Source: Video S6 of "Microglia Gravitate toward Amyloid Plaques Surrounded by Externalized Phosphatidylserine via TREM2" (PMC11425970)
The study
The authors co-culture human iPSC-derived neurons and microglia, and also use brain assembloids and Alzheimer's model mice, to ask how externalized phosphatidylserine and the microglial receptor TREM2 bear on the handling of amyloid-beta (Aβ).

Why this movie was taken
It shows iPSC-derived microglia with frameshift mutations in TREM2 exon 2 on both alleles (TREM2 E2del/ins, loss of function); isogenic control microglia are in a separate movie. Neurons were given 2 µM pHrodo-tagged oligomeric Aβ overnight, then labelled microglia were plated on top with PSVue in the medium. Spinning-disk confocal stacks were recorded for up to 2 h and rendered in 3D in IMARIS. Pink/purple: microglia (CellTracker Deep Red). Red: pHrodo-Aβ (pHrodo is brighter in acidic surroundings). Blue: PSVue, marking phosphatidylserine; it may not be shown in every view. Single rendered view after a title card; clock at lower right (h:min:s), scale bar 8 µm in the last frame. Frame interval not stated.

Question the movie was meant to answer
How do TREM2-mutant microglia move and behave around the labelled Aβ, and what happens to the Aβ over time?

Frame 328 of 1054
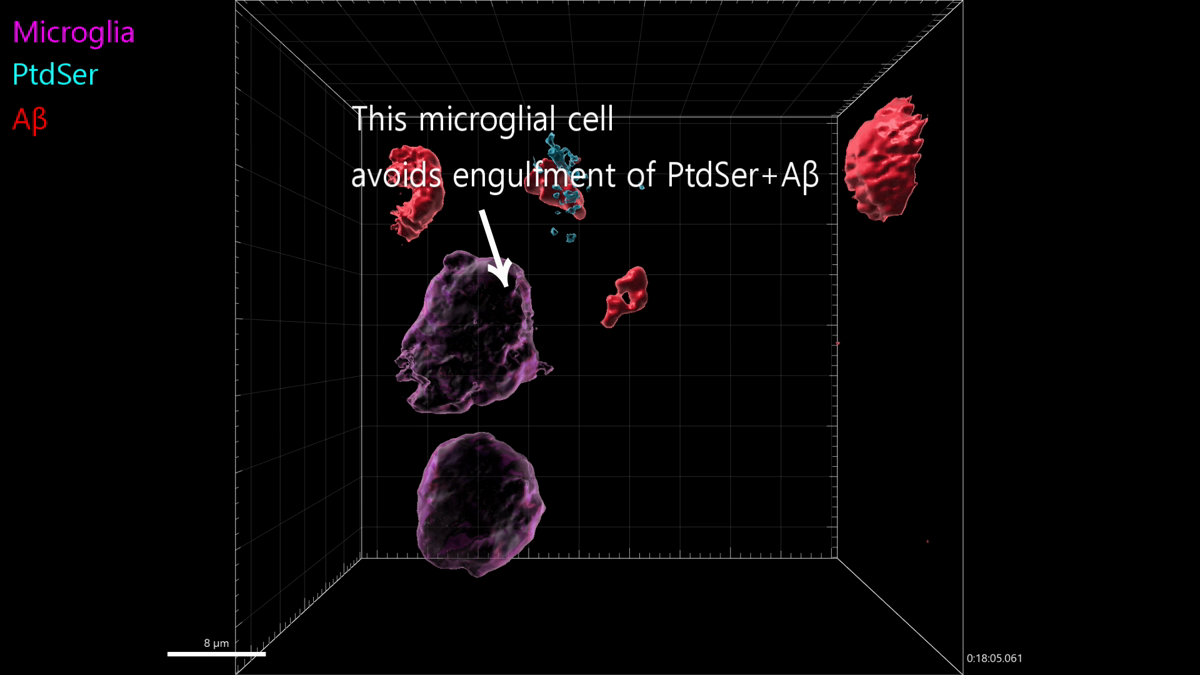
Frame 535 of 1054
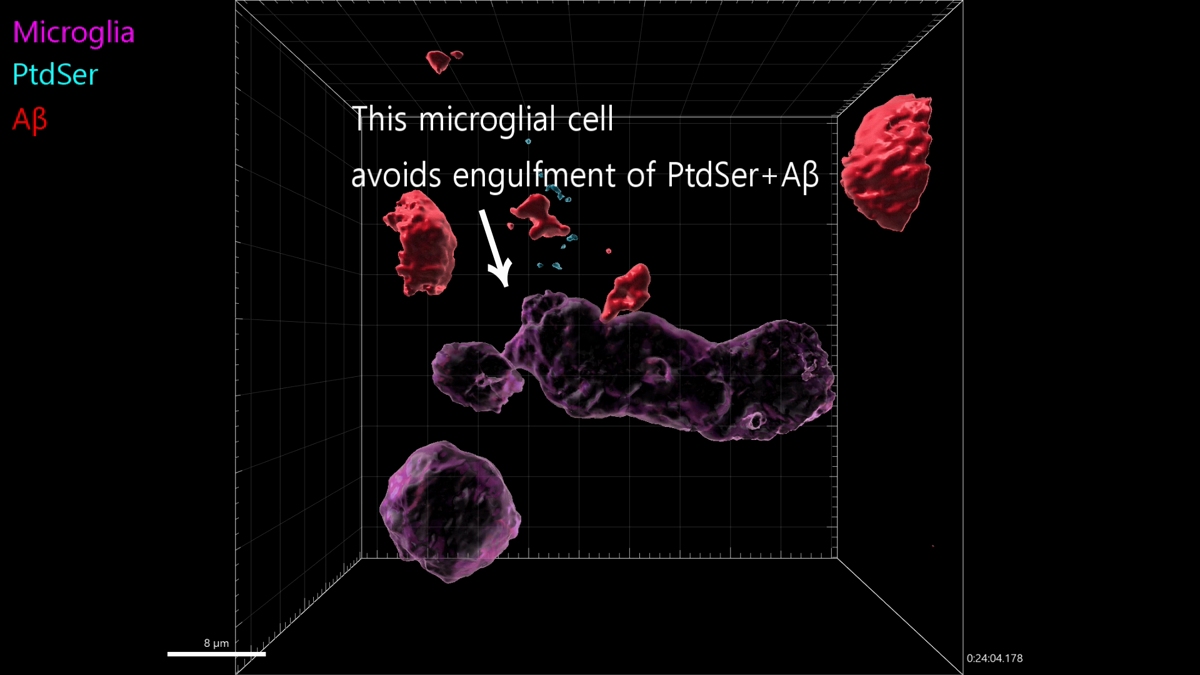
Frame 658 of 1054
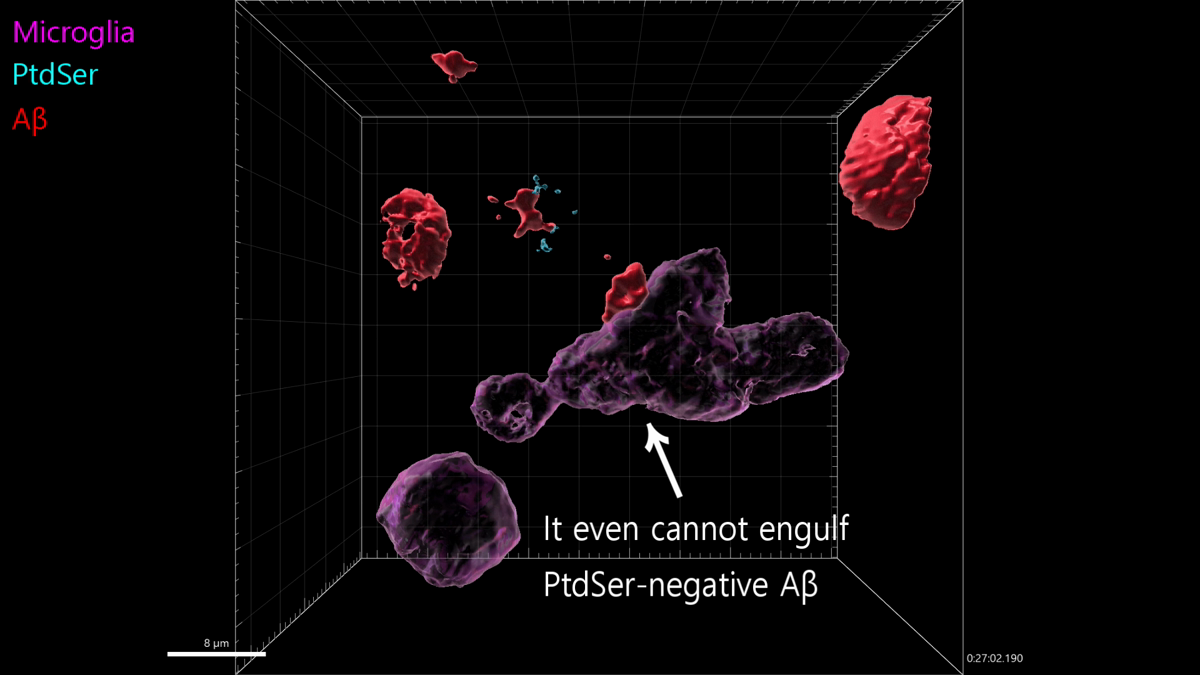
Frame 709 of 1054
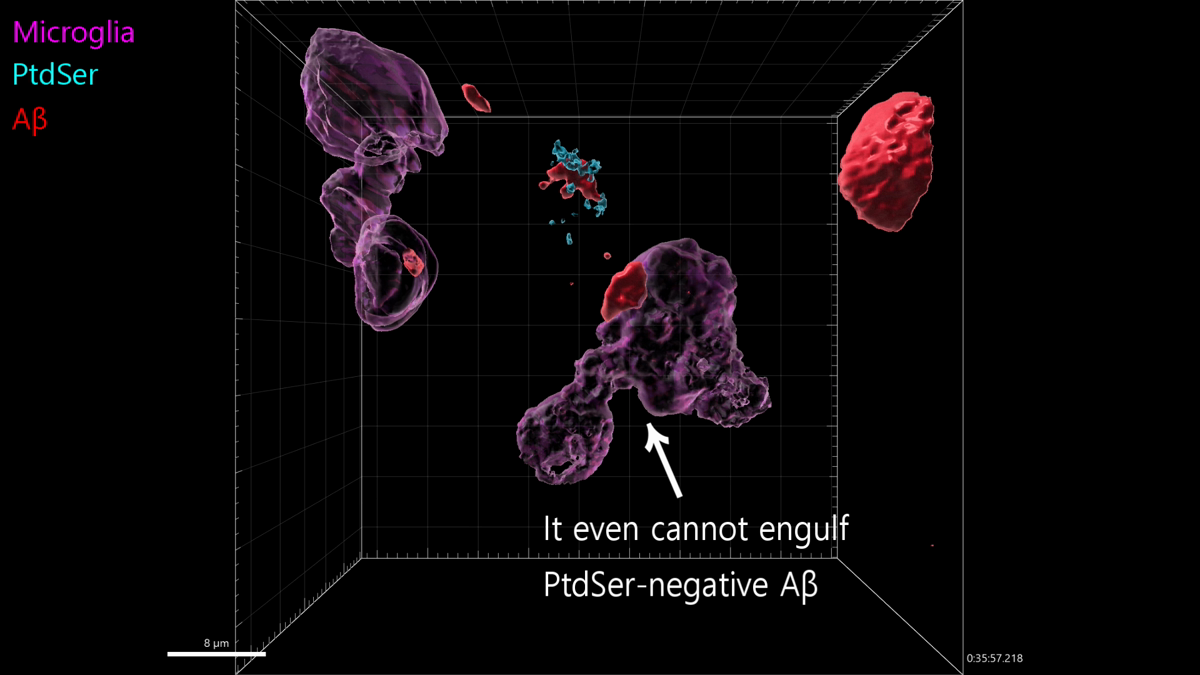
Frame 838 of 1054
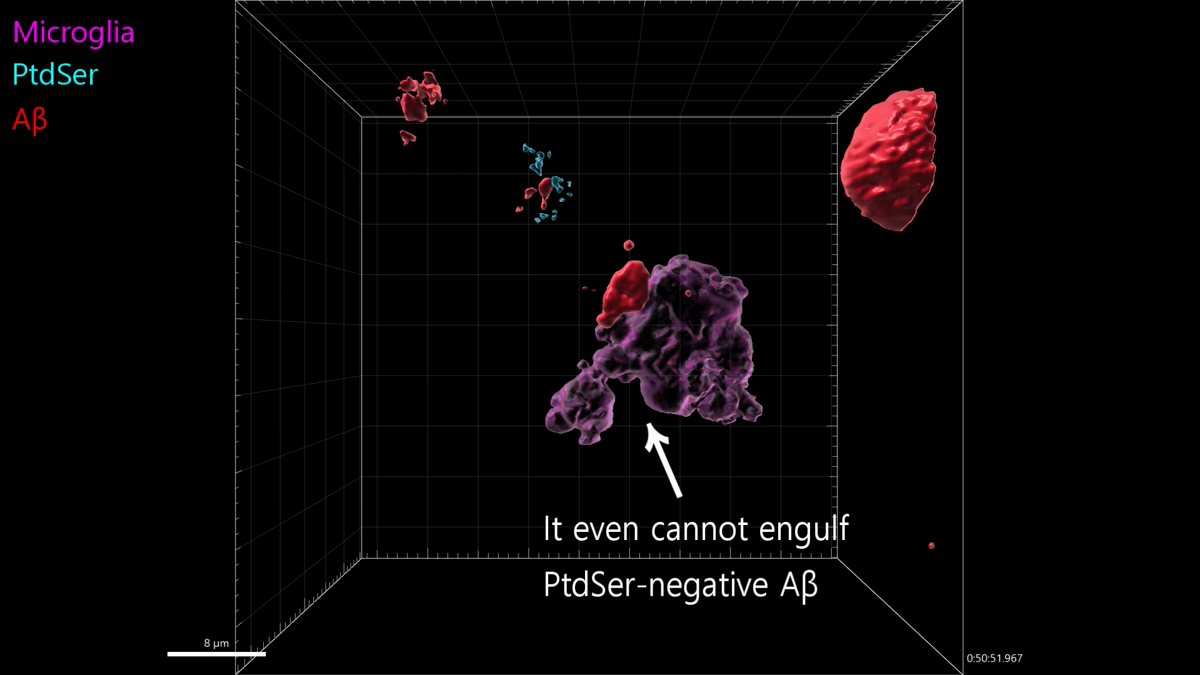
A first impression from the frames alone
A fast-moving mutant cell parks beside Aβ for nearly an hour: arrest without engulfment. Seen: probably the same cell relocates and reshapes over many micrometres between 15 and 24 min, then stays next to the PSVue-negative Aβ from 24 to 81 min while lobes, blebs and a cleft come and go. Other mutant microglia enter and leave during that time, so the field is not generally immobile. Inference: a stop or adhesion cue may survive TREM2 loss while cup closure fails, resembling frustrated phagocytosis. That differs from the on-screen word 'avoids'. One cell could also have stopped because of substrate adhesion or light stress.

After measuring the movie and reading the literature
Mutant microglia cell stops beside amyloid without swallowing it
One microglia cell lacking working TREM2 moved roughly 17 µm in nine minutes and then stayed beside an amyloid clump for the remaining 57 minutes without visibly wrapping round it, but nothing here shows that the amyloid made it stop.

The deciding tests are missing: many cells, dwell at amyloid against amyloid-free sites, raw depth, and imaging of the contact. What follows is one cell beside one fragment.

The movement is real. The clock gives a stack every 3 min. Between 15 and 24 min the cell centre stepped 3.9, 5.0 and 10.7 µm. It then slowed over about 9 min, and the later median was 0.21 µm/min, with 4.3 µm net from 33 to 81 min. The amyloid barely moved, so this is not drift. That the cell at 15 min is the cell at 24 min is probable, not proved. Cell and amyloid abut in projection at 20 of 20 time points from 24 min; an independent gap measure gives 0-1 pixel at 19 of 20. Lobes, blebs and a cleft continue to change. No enclosing cup is seen, though a depth gap or hidden cup cannot be excluded.

Why it stopped is untested. At 24 min a lobe had run past the amyloid; the cell then contracted and lost about 40% of its projected area by 48 min. It had been plated on the neurons shortly before imaging. General attachment or decline, with amyloid nearby by chance, fits best at about 50%. Stopping is not special to this contact. A bystander mutant cell stayed local from 15 to 27 min without visible amyloid contact, although it moved more and had shifted earlier. An ApoE4 cell became nearly still without clear contact. In the isogenic control, one tracked cell kept moving at about 0.8 µm/min with its amyloid, but at least two others stayed in place.

For an amyloid anchor, slowing began within one or two frames of contact and the edge held while the body later drifted. I give that about one in four. The touched pHrodo-amyloid nearly doubled in projected area, possibly slow uptake or acidification, but thresholded surfaces cannot say.

The paper shows this cell at 24, 30 and 80 min in Fig 5d and reports failed engulfment, yet its text says such cells 'passed by'. For this fragment the cell stayed. Fig S9 gives mean speeds only. Nearest earlier work separates contact from uptake at spines and finds TREM2-dependent uptake with grossly normal motility; human TREM2-null cells associate poorly with plaques in mice. What remains is one counter-example to that wording and a question for many-cell tracking.

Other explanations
1. Aβ-linked adhesion survives TREM2 loss while engulfment fails (the first reader's idea), about 25%. For: timing, 57 min beside the Aβ, the held edge. Against: n = 1; no cup seen, so strict 'frustrated phagocytosis' is not shown; stopping also occurs without Aβ contact and in controls. Untested: actin, integrins, SYK, depth.

2. Dying or light-damaged cell, about 15%. For: shrinkage, blebs from about 44 min, and S8 carries the label 'Being dead without engulfment of Aβ'. Against: area is stable after 48 min, shape keeps changing, other cells still arrive, and no PSVue appears on the cell (weak, because PSVue fades across the field). Fig S9b shows no PtdSer effect on dead-cell share within genotype; no between-genotype test is marked there.

3. Slow partial uptake or acidification at the contact, about 10%. For: the touched pHrodo area nearly doubles, and a small red spot lies over the cell. Against: thresholded rendering, other Aβ objects also change, no matched untouched fragment.

A depth gap between cell and Aβ, or an identity switch at 15-24 min, could undercut rival 1 and the approach phase. Raw stacks are needed.

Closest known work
PMC10548173 (nearest; opened at passages): 3D live imaging shows microglia contacting PSVue+ spines for some time (figure covers 1 h) before a rapid engulfment; Trem2 R47H cells lose preferential uptake of Aβ-bound synaptosomes without gross motility change. Same: contact separable from uptake, and TREM2-dependent uptake. Differs: spines and synaptosomes, not Aβ clumps; no mutant dwell measurement in the passages read.

PMC11425970 (source; opened): same cell, reported as no engulfment; no dwell or speed-at-contact analysis found.

PMC7584603 (opened at passages): human TREM2-knockout iPSC microglia take up less fibrillar Aβ, migrate less toward mixed Aβ and associate little with plaques in mice, with no significant scratch-wound motility change. Differs: population end points. Low plaque association argues against a strong surviving stop cue.

PMC12997214 (search abstract only): digestive exophagy of Aβ too large to engulf; relevant to rival 3.

Left as new: one described example of a TREM2-null cell staying about 57 min beside an Aβ clump, which the paper's 'passed by' does not fit.

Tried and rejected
The first two segmentations leaked or split the cell and were replaced by a check for centroid and area after checking the overlay. For proximity, a check is not independent evidence (its mask bridges small gaps); I rely on the zoom and the gaps in a check. My earlier use of the falling contact share as evidence against a cup is withdrawn, since the growing Aβ outline explains most of it.

My earlier contrast 'the control keeps moving' is narrowed to one tracked cell, because other Aβ-bearing control cells stay in place (by eye, not tracked).

Whole-field drift was rejected (the Aβ stays put), as were frozen frames (clock and shape change). Cells that appear or vanish between 3-min frames may be floating or filtered out in rendering, so they do not prove crawling. S5 tracking after 62 min was discarded (mask broke up), as were S8 steps before about 1 h (unstable view and mask). At 81 min the main mask was cut at the arriving neighbour.

